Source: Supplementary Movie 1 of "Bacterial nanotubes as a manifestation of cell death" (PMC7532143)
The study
The authors examine nanotubes, membranous tubes that have been reported in Bacillus subtilis and proposed to link cells. They ask which genes, growth conditions and sample preparation methods affect whether these tubes form, using electron microscopy, structured illumination microscopy and time-lapse fluorescence microscopy.

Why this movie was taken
It follows a field of many wild-type B. subtilis cells (strain LK1432) from exponential phase, prepared by the "P-GLG" method: live, unfixed cells in liquid PBS between a poly-L-lysine-coated slide and coverslip, with about 80 kPa pressure applied to the coverslip for 10 s. Left panel: phase contrast. Middle: Nile Red membrane stain (red). Right: merge of the two. Time is printed at upper left; the five frames run from 1 min to 25 min. Time zero is the start of microscopy, typically about 30 s after the coverslip was added. No scale bar is visible in the frames seen.

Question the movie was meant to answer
How do the cells and the membrane-stained material look over time in this preparation, and does anything change?

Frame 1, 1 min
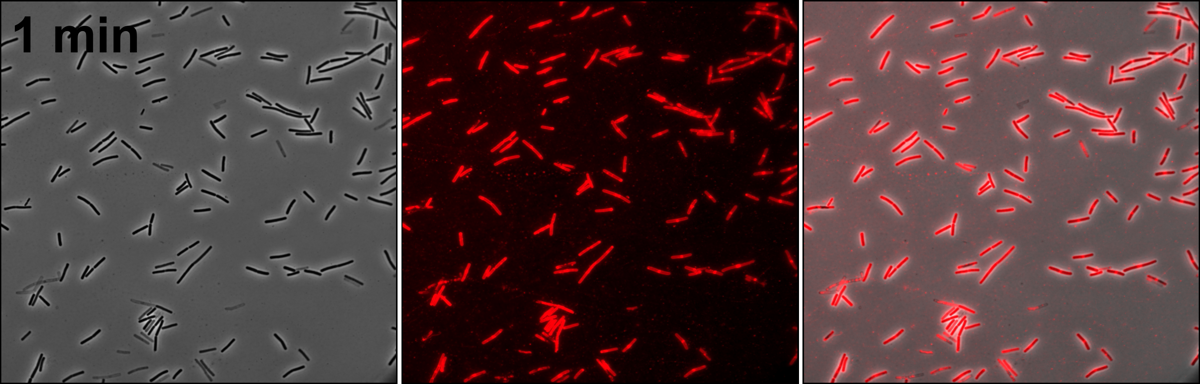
Exponential-phase *B. subtilis* cells are rods bounded by one plasma membrane, held against turgor by a thick peptidoglycan wall. Growth requires the cells to cut and rebuild that wall continually, and they divide by building a septum across midcell. Any membranous tube leaving a cell must therefore pass through a gap in the wall. The experiment asks whether such tubes are present from the start or appear as these cells sit pressed against glass in PBS, which lacks a carbon source and combines mechanical stress with starvation.

At 1 min most cells appear intact: about 85% of rods are fully phase-dark, so their dense cytoplasm is retained, and Nile Red follows smooth rod outlines. Many carry a bright midcell spot or band, probably a septum where two membranes lie together, as expected in a dividing population. A minority are already damaged. Scattered cells are phase-pale, suggesting lost cytoplasm, and one in the close-up has patchy, ragged membrane with material spilling past its ends. Small Nile Red puncta dot the glass, probably vesicles or lysis fragments, though dye aggregates are possible. Some puncta line up in faint beaded rows several cell lengths long, which may be remnants of membrane drawn from cells that failed before imaging began. I see no clear tube joining intact cells; a faint streak beside the ragged cell is ambiguous. Whether the brief pressing caused this early damage cannot be told without an earlier frame.

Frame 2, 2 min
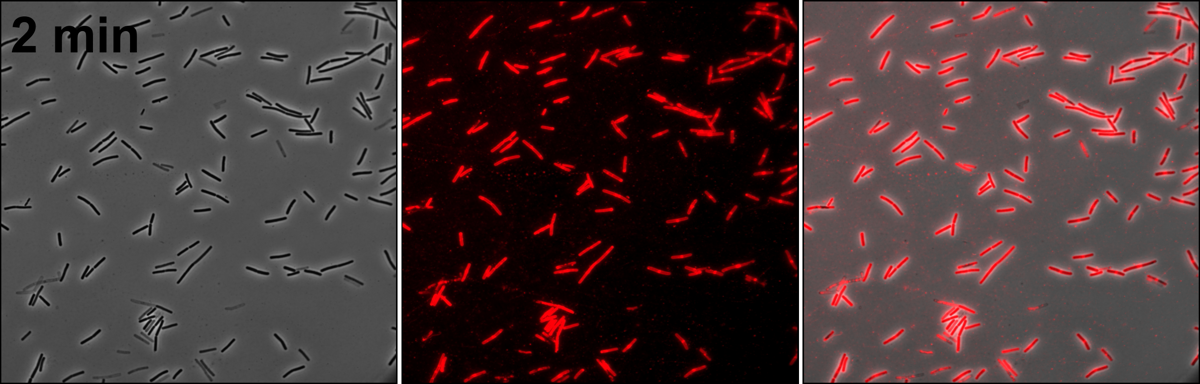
The first clear membrane filament has appeared although the population as a whole is holding steady. A rod near the edge of the field, smooth at 1 min, now trails a thin curved Nile Red filament about a cell length long from one pole. The rod is still phase-dark, so membrane has left it before any large loss of cytoplasm. A small breach in the wall would allow this: in theory, turgor pushes the membrane out of a Gram-positive cell once a wall hole exceeds roughly 15 to 24 nm (PMC3565739). The filament has a free end and reaches no partner cell.

Other phase-dark rods keep their cytoplasm, outlines and midcell membrane bands, and the cells that were already pale stay pale, so I see no new wholesale lysis. One minute is too short to judge growth, since even a fast-dividing *B. subtilis* would lengthen by only a few percent. A Nile Red spot beside one rod of a V-shaped pair was already there at 1 min and is only slightly brighter, so it is not evidence of a new extrusion.

Most puncta, including the beaded rows between cells, have kept their positions, so they are probably held by the poly-L-lysine rather than diffusing. The rows could be stranded debris or beaded membrane remnants, but they form no clear continuous link between intact cells.

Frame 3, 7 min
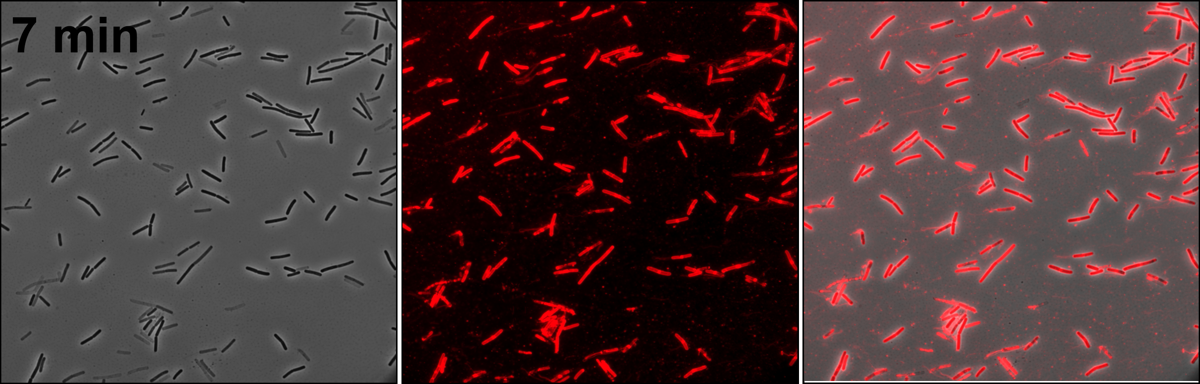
More cells are now shedding membrane into the liquid, and some are losing their contents. Many rods that had smooth outlines at 2 min trail thin, wavy Nile Red streamers, often from one pole, and the filament that came first now has others beside it. The cytoplasm is lagging behind: few additional rods are fully pale, but about a quarter of all rods have reached an intermediate grey, up from well under a tenth, so leakage looks gradual. One of the streamer-bearing rods has lost phase density and become patchy, and rods in the dense cluster have faded too. Another rod trails several long streamers while still almost fully phase-dark, so membrane can escape before most of the contents are lost.

The likely route is a local wall breach, where turgor pushes membrane out. Wall-cutting autolysins acting in starved, stressed cells could open it, as could delayed mechanical damage. Many streamers trail in a similar direction, suggesting that liquid flow draws them out; I see no convincing bridge between intact neighbours.

Most rods remain dark without obvious lengthening. The spot beside the V-shaped pair stays a spot, so it is probably an attached vesicle or particle.

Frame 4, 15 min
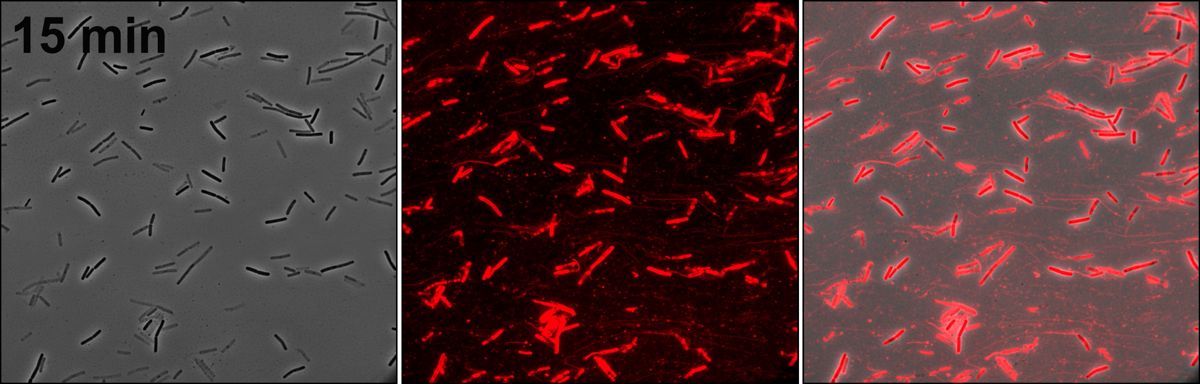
Lysis and membrane extrusion have spread through the population. About half of the rods are now pale, against roughly one in eight at 7 min, and the long rod in the close-up has faded to about half of an intact cell's contrast. Nile Red-stained filaments, some several cell lengths long, now cross the spaces between cells; their total visible length has risen more than threefold. Brighter staining overall exaggerates this only in part.

Membrane release leads cytoplasmic loss in several cells. The upper rod of the V-shaped pair and a rod near the lower edge have gone from smooth outlines to patchy membrane with long filaments at a pole, yet both keep roughly 70% of an intact cell's phase contrast. Another rod with a bundle of long filaments is still nearly fully dark. A breach can therefore let membrane out while much of the dense cytoplasm stays inside.

Little new synthesis is needed: by geometry, one rod's plasma membrane could make tens of micrometres of a tube about 50 nm wide. In other work, *B. subtilis* deprived of a carbon source loses its proton motive force and autolyses (PMC5355886), so starvation here could probably open the wall in the same way.

The filaments' shared alignment still favours flow. One filament runs from a rod toward a neighbouring cluster, but contact does not show a continuous channel. Other rods remain dark and without visible filaments, so failure is unsynchronized.

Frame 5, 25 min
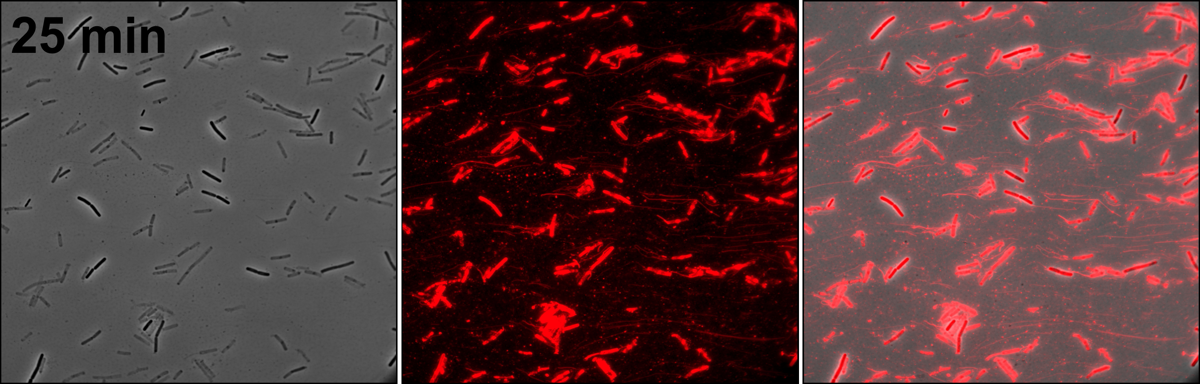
Lysis continues cell by cell: about 70% of rods are now pale and only about one in eight is still fully dark. The lower rod of the V-shaped pair and the short rod lying against two intact neighbours were phase-dark without visible filaments at 15 min. Both have turned pale, so their cytoplasm has leaked, and new Nile Red filaments lie at their ends. The upper rod of the V already had filaments at 15 min and has now lost most of its contrast too, so in that cell membrane release came well before most of the leakage. The short rod's two neighbours remain dark, as does the curved rod, with smooth outlines and no visible filaments. Failure therefore probably depends on each cell's own wall and membrane, and contact with a dying cell does not immediately spread it. Across the field, neighbours are no more alike in phase density than chance would give.

The pale ghosts remain rod-shaped, so much of the peptidoglycan wall probably survives and the breaches are local, fitting autolysin cuts or mechanical damage. In other work, *B. subtilis* ghosts made by a prophage endolysin kept a largely intact wall with local holes (PMC5589764). The long arched filament from 15 min has kept its course, so extruded membrane is stable and probably stuck to the poly-L-lysine. The filament network as a whole has grown much less than it did between 7 and 15 min, so much of the late fading is leakage from cells and filaments already in place.

Across the movie, filaments accumulate as cells die, which favours their being products of failing cells rather than links built by healthy ones. The movie alone cannot separate the effects of pressure and starvation.

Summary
*B. subtilis* holds its plasma membrane against turgor with a peptidoglycan wall, so membrane can leave only where that wall is breached. At 1 and 2 min about 85% of rods were phase-dark and smoothly outlined, with a few already pale; the first clear filament appeared at 2 min, from a rod that was still dark. By 7 min many rods trailed Nile Red-stained membrane and about a quarter were partly faded. By 15 min half were pale and long filaments crossed the spaces between cells. By 25 min about 70% were pale ghosts, with a dark minority and a field full of filaments. Dark survivors lengthened by less than about 10%, so there was no clear growth, as expected without a carbon source.

The likely sequence is a local wall breach, membrane extrusion and then gradual cytoplasmic leakage, with liquid flow drawing the membrane out. Several rods carried long filaments while keeping about 70% or more of an intact cell's phase contrast. Autolysins freed by falling membrane energy, delayed mechanical damage, or both could open the wall. The surviving rod shapes suggest that much of each wall remains. Deaths were staggered, and neighbours were no more alike than chance, so each cell probably fails according to its own condition.

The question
The population changes markedly: intact cells become pale ghosts, and membrane goes from rod outlines plus scattered puncta to abundant long filaments. Apart from faint beaded rows, the 1 min frame shows almost no filaments; one is clear at 2 min, more at 7 min, and most of the rise falls between 7 and 15 min, alongside cell death. The movie answers this descriptive question clearly.

It only partly answers what the filaments are. Their timing and their association with failing cells favour a product of dying cells, but correlation does not prove cause. Some cells visibly extrude membrane before most of their leakage, although gaps of 5 to 10 min hide the order in many others. A companion one-minute series of the same preparation (Movie 3) agrees: a tube leaves a rod that keeps about 90% of its phase contrast, which then falls to about half over 13 min. Brighter staining may inflate later counts. Without unpressed or nutrient-fed controls, pressure and starvation cannot be separated, and no frame tests whether filaments carry material between cells.

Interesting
1. Death is staggered, and by 25 min dark rods remain beside pale ones, even within the same row. Cells may differ in autolysin level, cell-cycle stage or local damage. The pattern is clear, the cause a guess. Test: time lysis in cells carrying reporters for the motility sigma factor SigD, which controls some autolysins, and in autolysin mutants; a *lytBC* mutant is reported to make fewer nanotubes (PMC7176660).

2. Ghosts keep their rod shape and still stain strongly with Nile Red after losing phase density. The wall probably persists with much of the membrane inside, although dye reaching newly exposed membrane could contribute. Moderate confidence. Test: co-image a fluorescent wall label, a cytoplasmic protein and a membrane protein at second-scale intervals.

3. Filaments share one direction much more strongly than the rods do, which suggests flow shapes them more than neighbouring cells do. The rods themselves lean weakly along nearly the same axis, so some of the alignment could come from the cells or from flow at loading. Alignment is fairly certain, flow likely. Test: impose or reverse flow in a microfluidic chamber. Prophage endolysins are another possible wall-opener, checked with a prophage-cured strain.

